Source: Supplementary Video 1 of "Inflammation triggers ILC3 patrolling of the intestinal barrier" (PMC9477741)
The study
The authors use intravital two-photon imaging of the small intestine in anaesthetised mice to study the behaviour of group 3 innate lymphoid cells (ILC3s) and what influences it.

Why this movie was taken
It is part of the basic description of villus ILC3s in untreated mice that also have other lymphocytes. Irradiated wild-type mice received mixed bone marrow, about 95% from Rag2-/- RorcGFP Il22TdT mice (no T or B cells) and 5% from ActbECFP mice, and were imaged seven weeks later in the ileum villi. Green: RorcGFP, marking ILC3s. Red: Il22TdT, reporting Il22 expression. Blue: ActbECFP donor cells, a mixed population including B, T and myeloid cells. Magenta: background. Left, overview; right, enlargements of the numbered squares: 1, ECFP+ cells; 2 and 3, ILC3s. Frames are 2D projections of a volume typically 40-60 µm thick (7 µm steps), typically one per 60 s. Clock starts at 00:00; its units and the total duration are not stated. Scale bar 50 µm.

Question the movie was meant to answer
How do ILC3s and ECFP+ cells behave over time within the villi, and do the ILC3s express Il22?

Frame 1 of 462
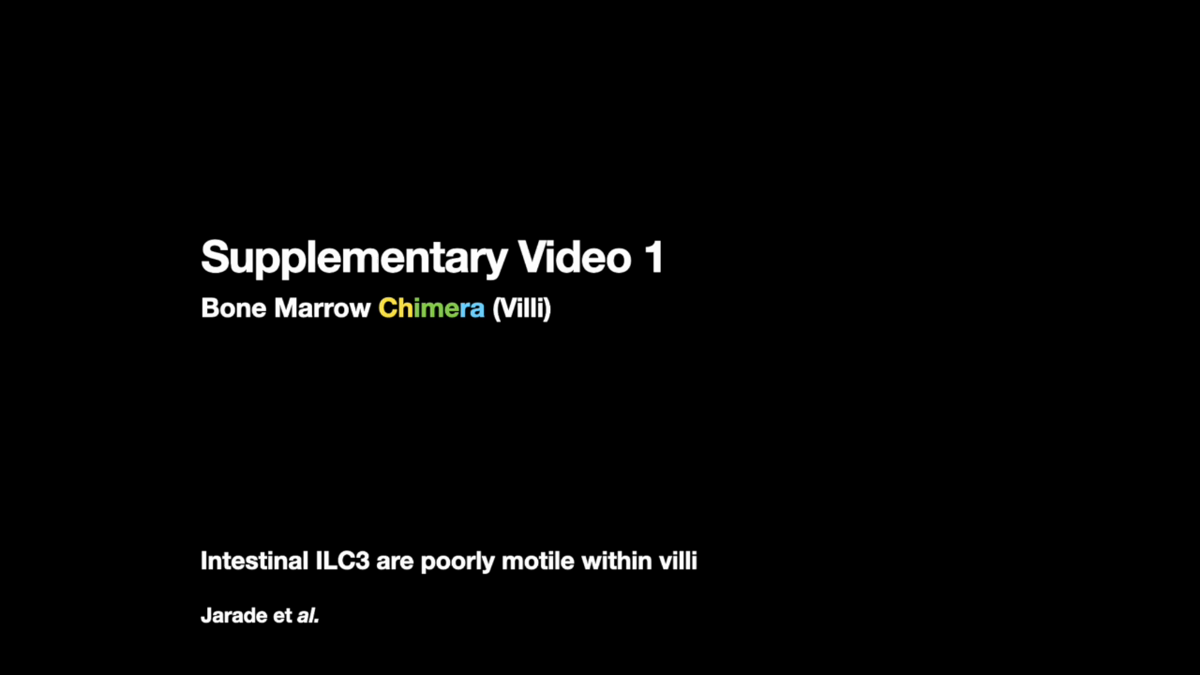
Each ileal villus is a finger of lamina propria, with capillaries, a lacteal and stroma, wrapped in a single layer of absorptive epithelium. Group 3 innate lymphoid cells live in that core. They depend on the transcription factor RORγt, encoded by Rorc, and in other work they answer IL-23 and IL-1β from myeloid cells by releasing IL-22, which drives epithelial cells to make antimicrobial proteins and supports barrier repair. They lack antigen receptors, so whether they patrol or hold a post matters for how they sense trouble and deliver cytokine.

In this chimera most donor marrow cannot make T or B cells, so RorcGFP should mark ILC3s rather than Th17 cells, while Il22TdT reports which of them express Il22. The small ECFP donor fraction restores B, T and myeloid cells, giving neighbours whose movement can be compared in the same villus. Those adaptive cells matter because they probably restrain ILC3 activation, by limiting microbial stimulation and competing for cytokines.

No tissue is visible yet: this is a title card, and its statement that ILC3s are poorly motile within villi is the authors' conclusion. Motility and Il22 expression remain to be judged from the cells themselves.

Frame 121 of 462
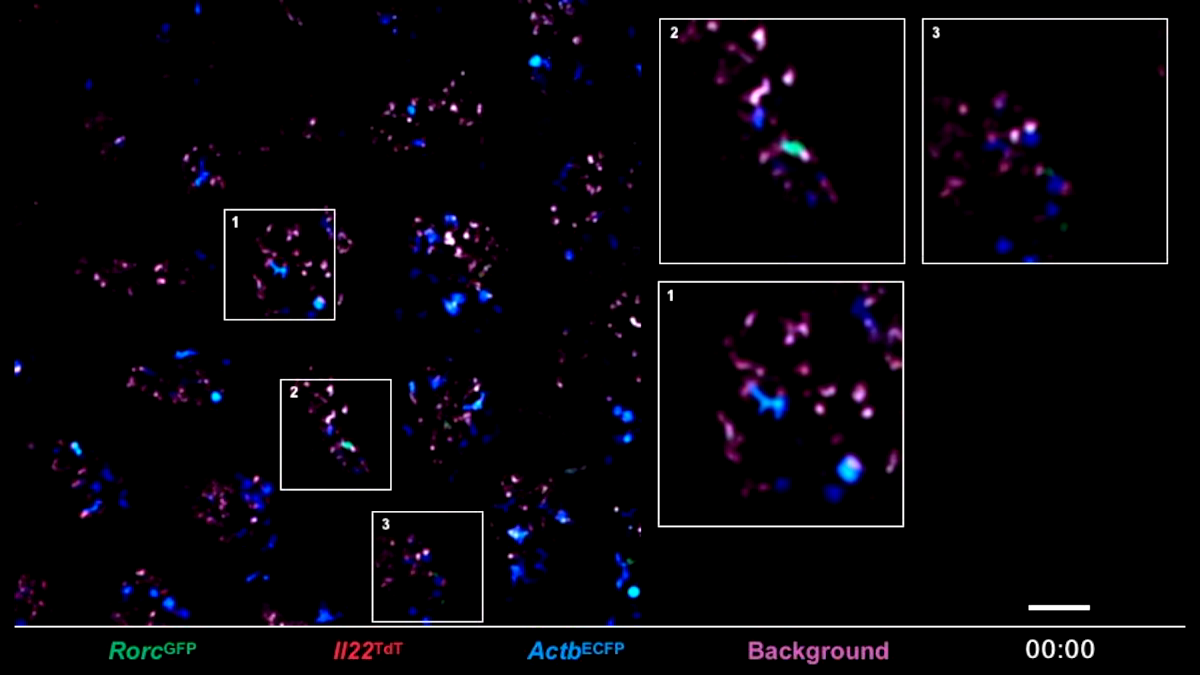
At this starting point (00:00), donor-derived immune cells already occupy the lamina propria cores of many villi, seen as separate clusters. The dark gaps between them are presumably unlabelled epithelium and lumen. ECFP+ cells are found in most cores although they came from only about 5% of the marrow. That probably reflects B and T cells filling a niche the Rag2-/- marrow cannot, whereas donor myeloid cells had to compete. Some ECFP+ cells are compact, like lymphocytes; the branched one in square 1 could be a myeloid cell or a crawling lymphocyte, and shape alone cannot decide.

RorcGFP+ ILC3s are much sparser: one bright, elongated cell in square 2 and faint ones in square 3, lying close to ECFP+ cells. ILC3s from surviving host cells would be unlabelled, so this may undercount them. No ILC3 shows clear Il22TdT signal, though background speckles could hide a weak one. One time point says nothing yet about motility.

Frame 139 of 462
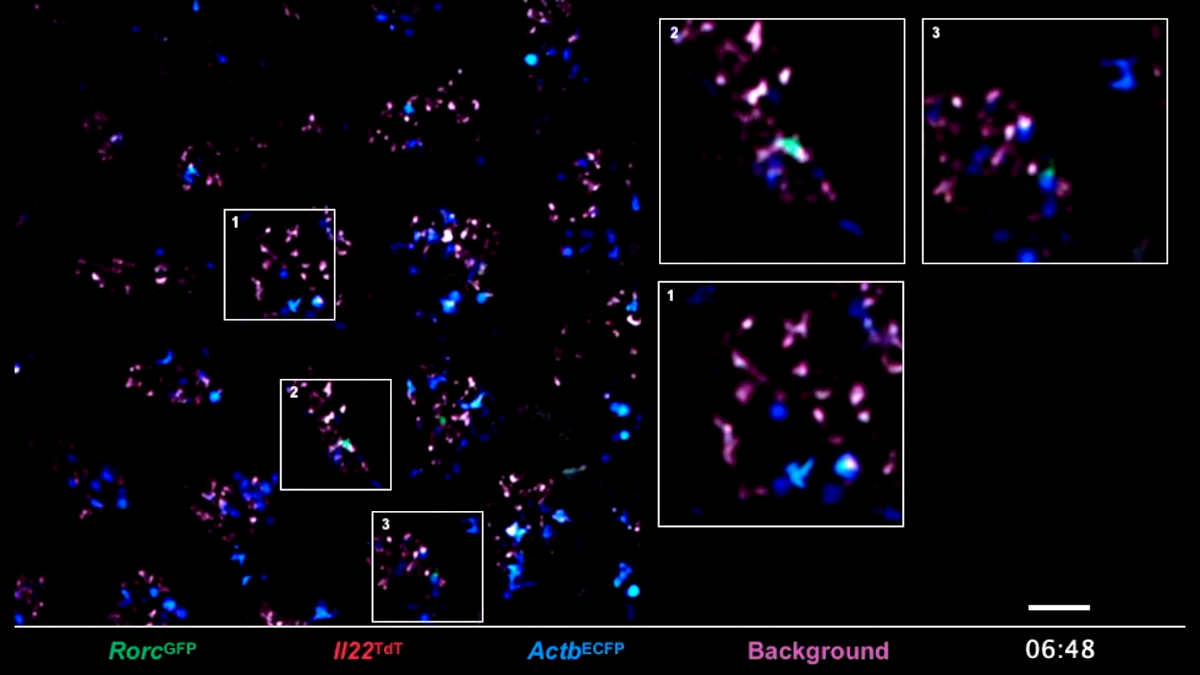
The two populations now behave differently: some ECFP+ cells crawl, while the ILC3s hold their posts. In square 1, the branched ECFP+ cell travels roughly 30 µm across the core by 05:06, then pauses and reshapes its protrusions. This looks like amoeboid migration, with actin pushing out temporary extensions and myosin probably pulling the rear along. Such travel argues against a fixed, tissue-rooted macrophage but still fits a lymphocyte or a motile dendritic cell. Its round ECFP+ neighbour and the background landmarks stay put, so tissue drift does not explain the movement.

Other ECFP+ cells move outside the clusters beside squares 2 and 3; these may be lymphocytes patrolling within the epithelium.

The square 2 ILC3 stays in place, changing only its outline. The fainter RorcGFP signal in square 3 becomes clearer but remains beside ECFP+ cells, perhaps held by adhesion or local chemokines. Neither shows convincing Il22TdT; the bright spot touching the square 2 cell matches background.

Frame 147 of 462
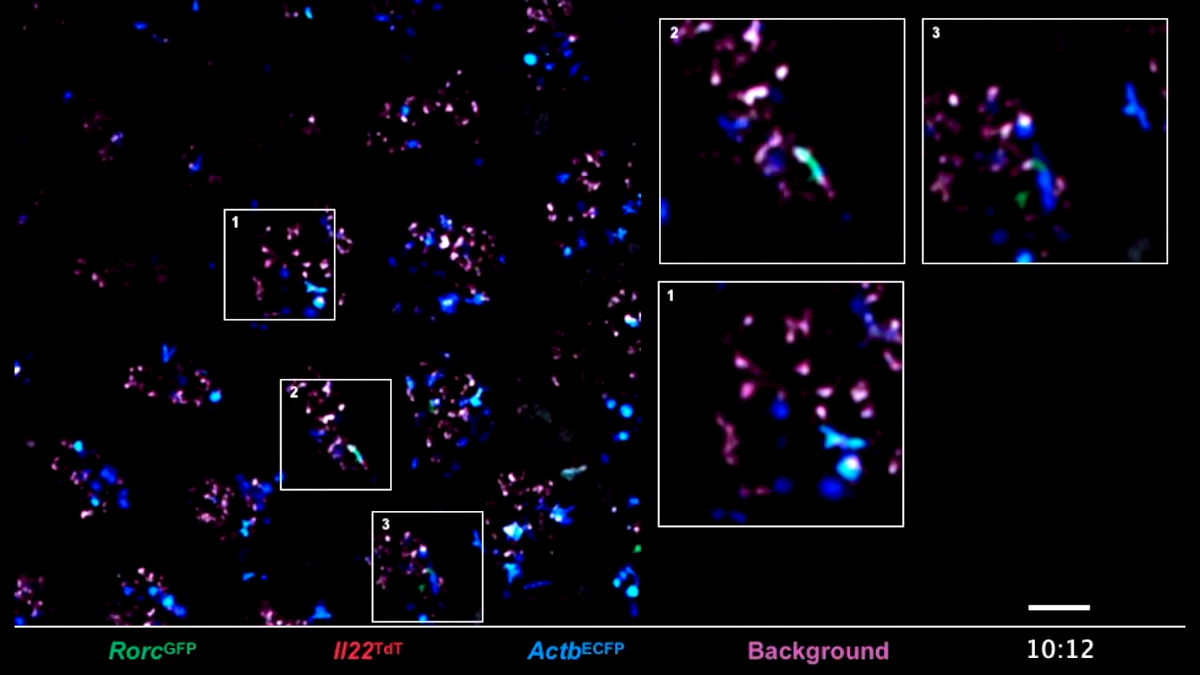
The ILC3s are not frozen: they shift and stretch over about a cell length, while nearby ECFP+ cells cover more ground. In square 2 the ILC3 elongates and slides about 10 µm along the core by 08:30, then largely stops. It slips past a bright spot that itself does not move. That spot is therefore probably background rather than Il22TdT, and no clear Il22 expression is seen.

In square 1 the branched ECFP+ cell pushes a long protrusion past its stationary round neighbour, and the body follows roughly 20 µm. This looks like protrusion-led crawling, and it does not stop for lasting contact.

In square 3 two ECFP+ bodies, separate since the start, draw into one elongated mass. The RorcGFP signal resolves into two parts, one lying along the upper ECFP+ body and one roughly 14 µm away. Two ILC3s drawing apart, or one entering the imaged depth, would explain this; division cannot be inferred.

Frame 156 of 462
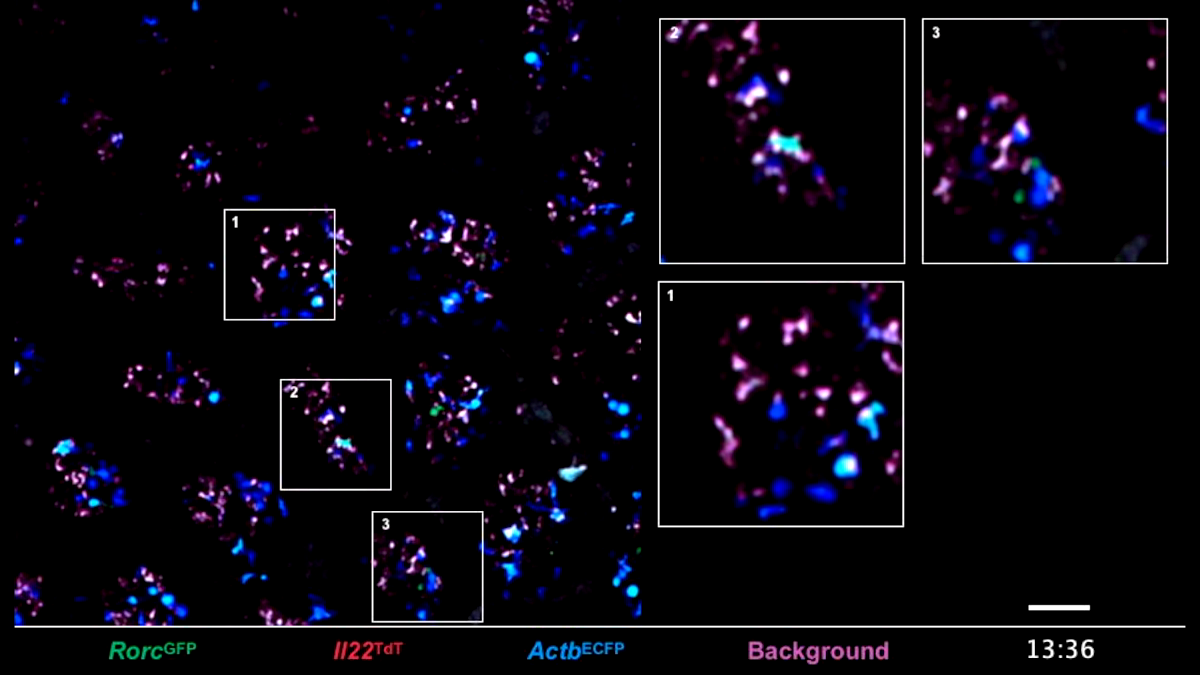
The square 2 ILC3 turns back. It shortens by 11:54, then spreads into a blunt, several-armed shape about 11 µm away by 13:36, within a few micrometres of where it sat before its first slide. Rear retraction followed by new protrusions would explain this, and such an out-and-back move could let the cell sample nearby stroma and myeloid cells without leaving its post. ECFP-like signal now fills the same outline as RorcGFP, which spectral overlap would give most simply; contact or cells stacked in depth remain possible.

In square 3 both RorcGFP+ bodies stay beside the two ECFP+ bodies, which crowd closer together. The RorcGFP+ bodies remain about 14 µm apart while the lower one touches and then leaves the ECFP+ signal, so this is local shuffling.

In square 1 the branched ECFP+ cell changes direction and climbs about 13 µm away from its stationary round neighbour, showing that their proximity was transient. ILC3 and ECFP+ cell displacements are similar over this interval. No convincing Il22TdT signal appears in the ILC3s.

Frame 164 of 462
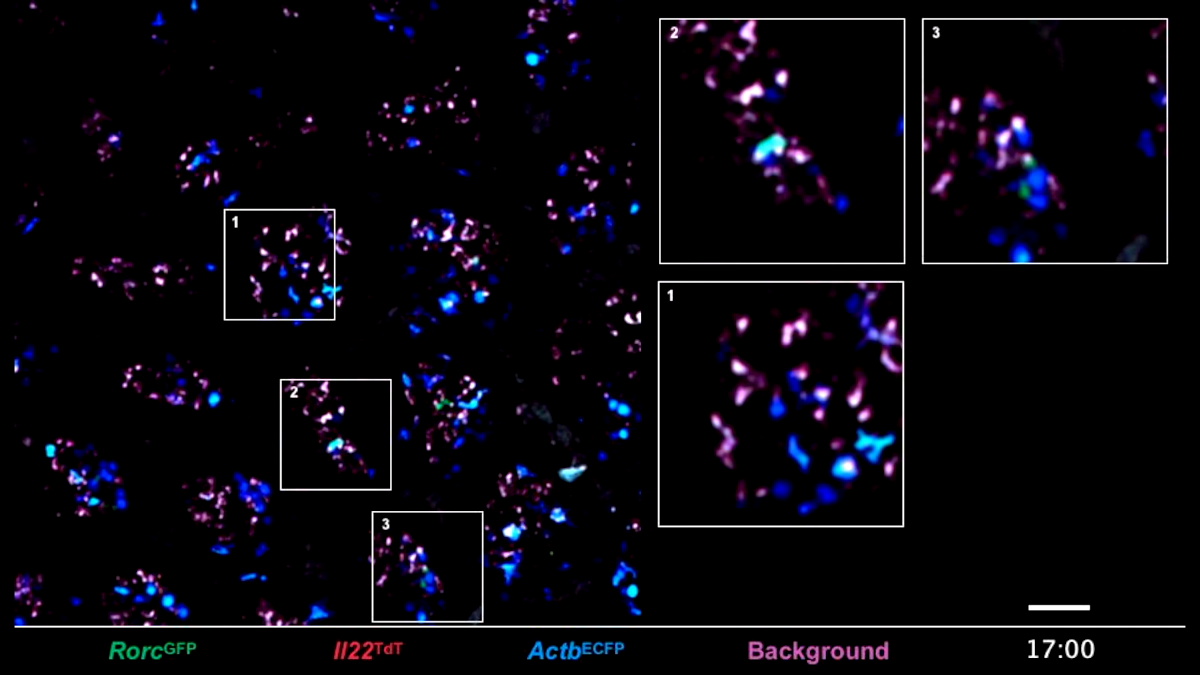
The cells mostly rework their local contacts rather than leave the villus. In square 1 the branched ECFP+ cell doubles back: after 15:18 it drops about 11 µm toward its stationary round neighbour and spreads into several arms. Such turning suits a confined search, perhaps steered by competing protrusions. Another ECFP+ cell lies nearby by 15:18 as a compact body, then stretches and shifts several micrometres by 17:00. It may be the dim, elongated cell that touched the round neighbour at 13:36, about 13 µm away, or one that crawled up from another depth.

The square 2 ILC3 draws in its arms and becomes a short, compact body, shifting only about 6 µm. In the unboxed villus next to it, a further RorcGFP+ cell goes from branched to drawn out and moves about 8 µm along the core. In square 3 the lower RorcGFP+ body moves a few micrometres to lie against the ECFP+ signal by 15:18 and is still there at 17:00, while the two ECFP+ bodies separate again. Projection cannot prove contact. Neither square shows convincing Il22TdT in ILC3s.

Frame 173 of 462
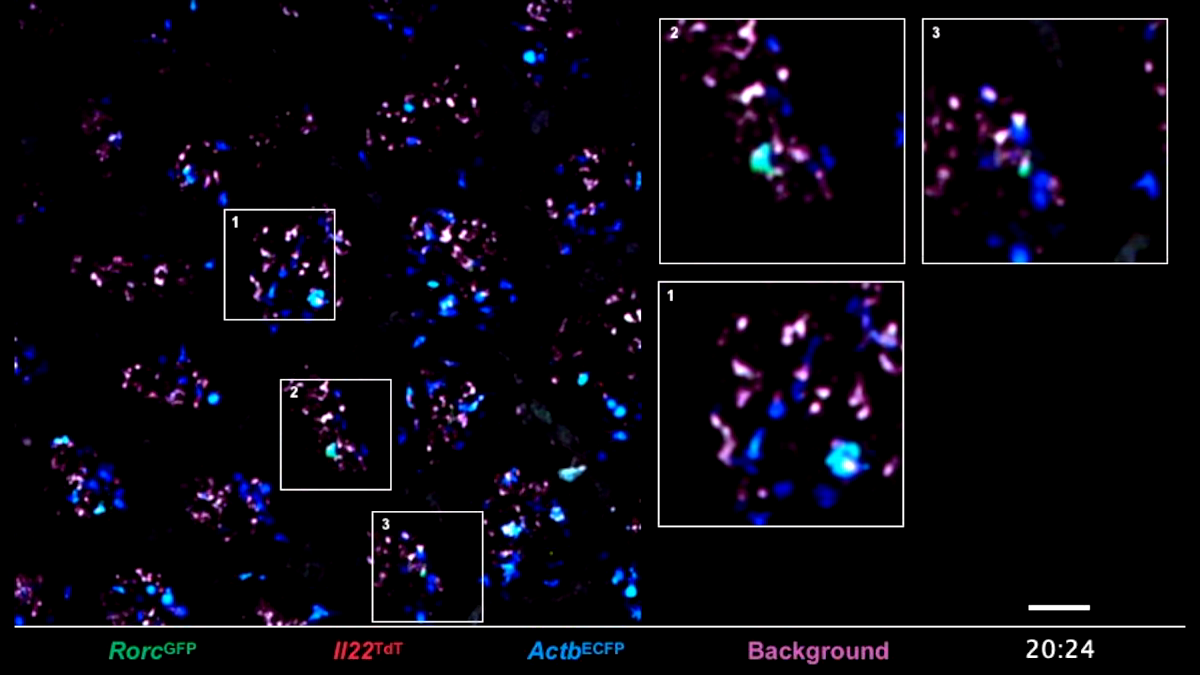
The ECFP+ cells make brief encounters while the ILC3s reshape close to their posts. In square 1 the branched ECFP+ cell moves about 10 µm onto its round neighbour, wrapping arms around it by 18:42, and at 20:24 the two form one compact mass. This could be a true embrace, perhaps a myeloid cell sampling a lymphocyte, or one cell lying above the other. A second, elongated ECFP+ cell meets another by 18:42 and is apart again by 20:24, a touch-and-go contact typical of scanning.

The square 2 ILC3 rounds up and shifts about 7 µm, most of it before 18:42, to the opposite side of the core from its earlier slide. A nearby ECFP+ cell climbs roughly 15 µm. ECFP-like signal travels with this ILC3, which favours spectral overlap over a separate partner. The RorcGFP+ cell in the neighbouring unboxed villus thins by 18:42 and is lost by 20:24, probably by leaving the imaged depth.

In square 3 the two RorcGFP+ bodies draw together by 18:42 and only one remains distinct by 20:24, now slightly apart from the ECFP+ signal. They may overlap, or one may have left the imaged depth. The apparent contact was therefore short. Convincing Il22TdT is still absent from the ILC3s.

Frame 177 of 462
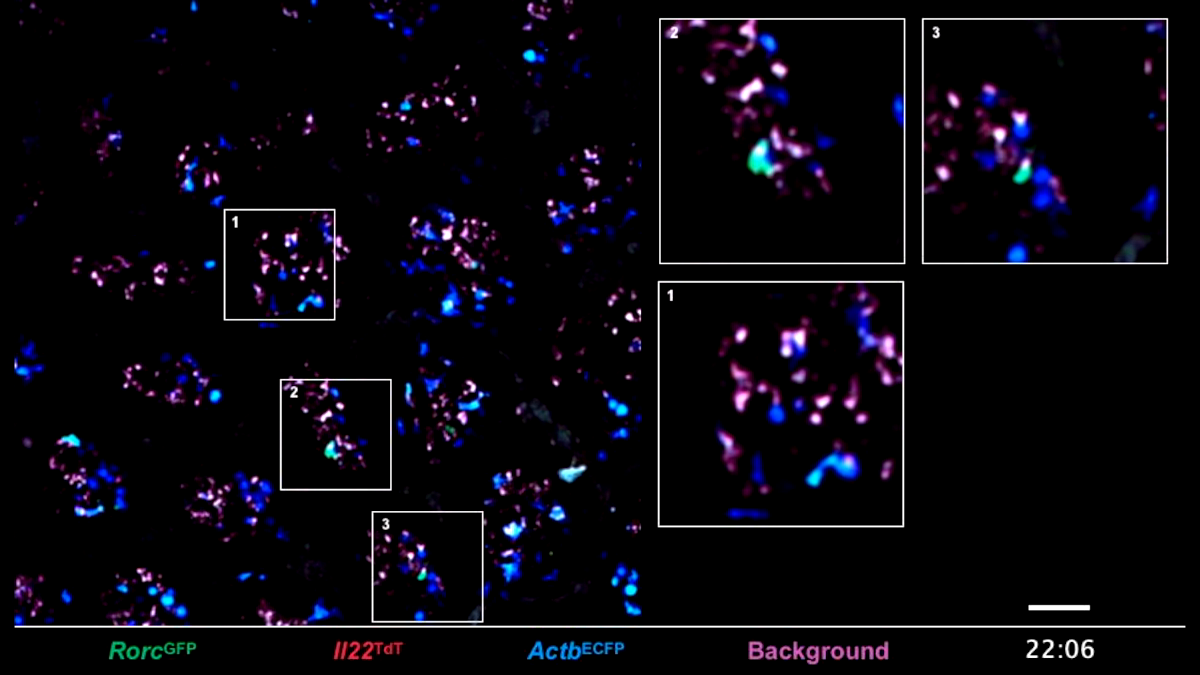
The embrace in square 1 is already loosening. By 22:06 the bright, branched ECFP+ cell has stretched an arm or its leading body roughly 10 µm away from the round neighbour, leaving a narrow neck between them. Both bodies can be told apart again, so the compact mass at 20:24 was a transient close association, not a fusion or engulfment. Protrusion with slow release of the trailing side would produce this shape. Whether any signal passed between the cells is unknown. The elongated ECFP+ cell nearby shifts several micrometres and dims, probably moving in depth.

The ILC3s barely travel meanwhile. The square 2 cell lengthens slightly in place. Most of its ECFP-like signal follows the outline and brightness of RorcGFP, as spectral overlap would, but a darker ECFP+ patch lies along its inner edge and may be a small neighbour. In square 3 one RorcGFP+ body stays beside the ECFP+ cells and shows more clearly. Neither ILC3 shows convincing Il22TdT.

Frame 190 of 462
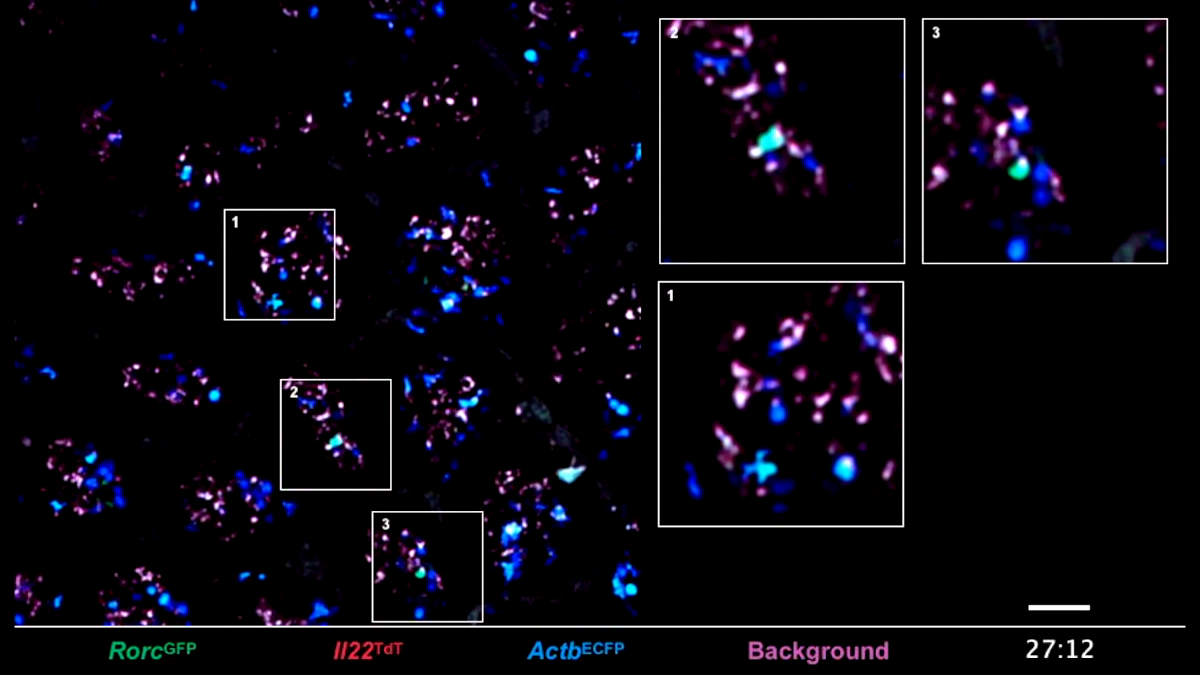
The close association in square 1 ends cleanly, and the branched ECFP+ cell goes back to searching. By 23:48 the neck to its round neighbour has gone. The branched cell then retreats step by step until about 30 µm separates the two bodies, while the neighbour keeps its position, rounds and brightens. Both cells survive intact, so no lasting adhesion formed, at least between these two. The mover keeps putting out arms, four of them by 27:12, probably competing protrusions that sample the stroma and set its next direction. Another elongated ECFP+ cell at the same end of the core crawls 20 µm or more.

The ILC3s travel much less over the same interval. The square 2 cell curves, then becomes compact and shifts roughly 8 µm, back toward where it began at 00:00, so its second excursion is also being reversed. ECFP-like signal again spreads evenly with RorcGFP over its body, as spectral overlap would, though a close partner is not excluded. The square 3 ILC3 rounds up in place beside the ECFP+ cells. Neither gains convincing Il22TdT.

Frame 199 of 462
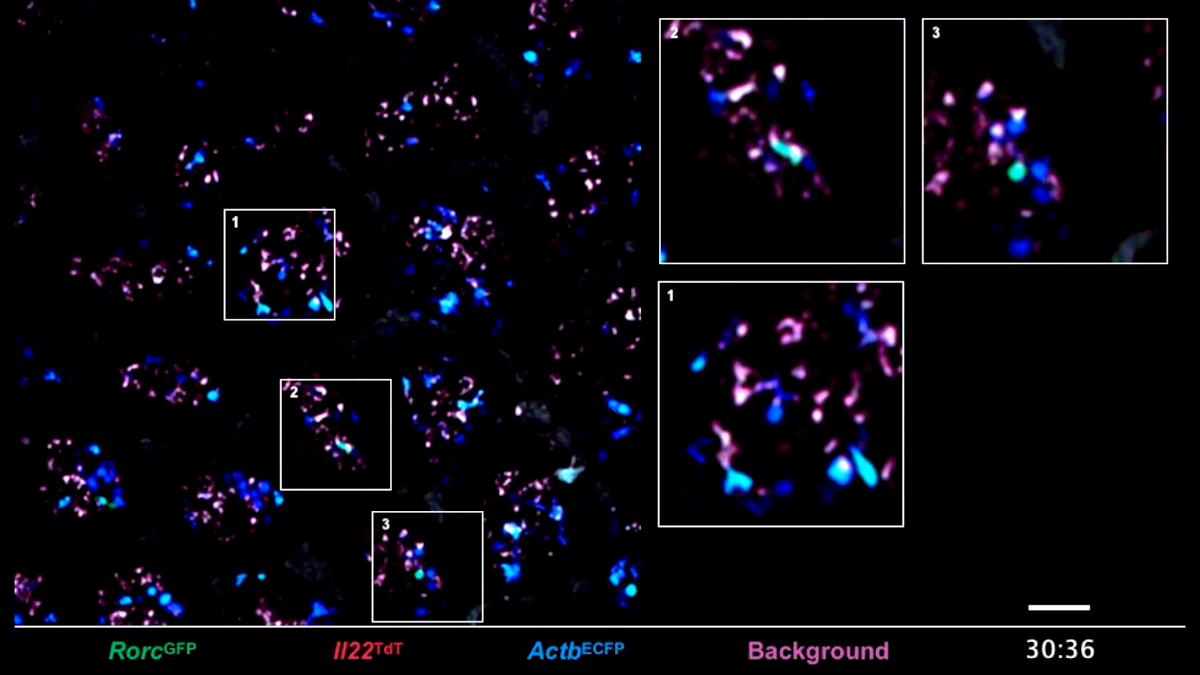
The ECFP+ cells keep exchanging neighbours while the ILC3s stay within about a cell length of their posts. In square 1 the branched ECFP+ cell draws in its four arms and moves another 10 µm away from its former partner, becoming a blunt wedge by 30:36. That round cell has not moved, yet a bright, elongated ECFP+ cell now lies against it. The newcomer was not evident at 28:54, so it probably rose from another depth or crawled in fast. The round cell's successive partners fit brief scanning, though contact is unproven in projection. In the core's middle an elongated ECFP+ cell apparently descends 15-20 µm to reach a stationary compact one, and another bright cell appears at the core's edge.

The square 2 ILC3 spreads short arms by 28:54, then stretches along the villus core, shifting about 8 µm in all. The square 3 ILC3 rounds up in place, and the bright spot touching it is lost, so that spot was probably background. Convincing Il22TdT remains absent. RorcGFP signal in an unboxed villus brightens as a stretched body, then shrinks, perhaps an ILC3 passing through the imaged depth.

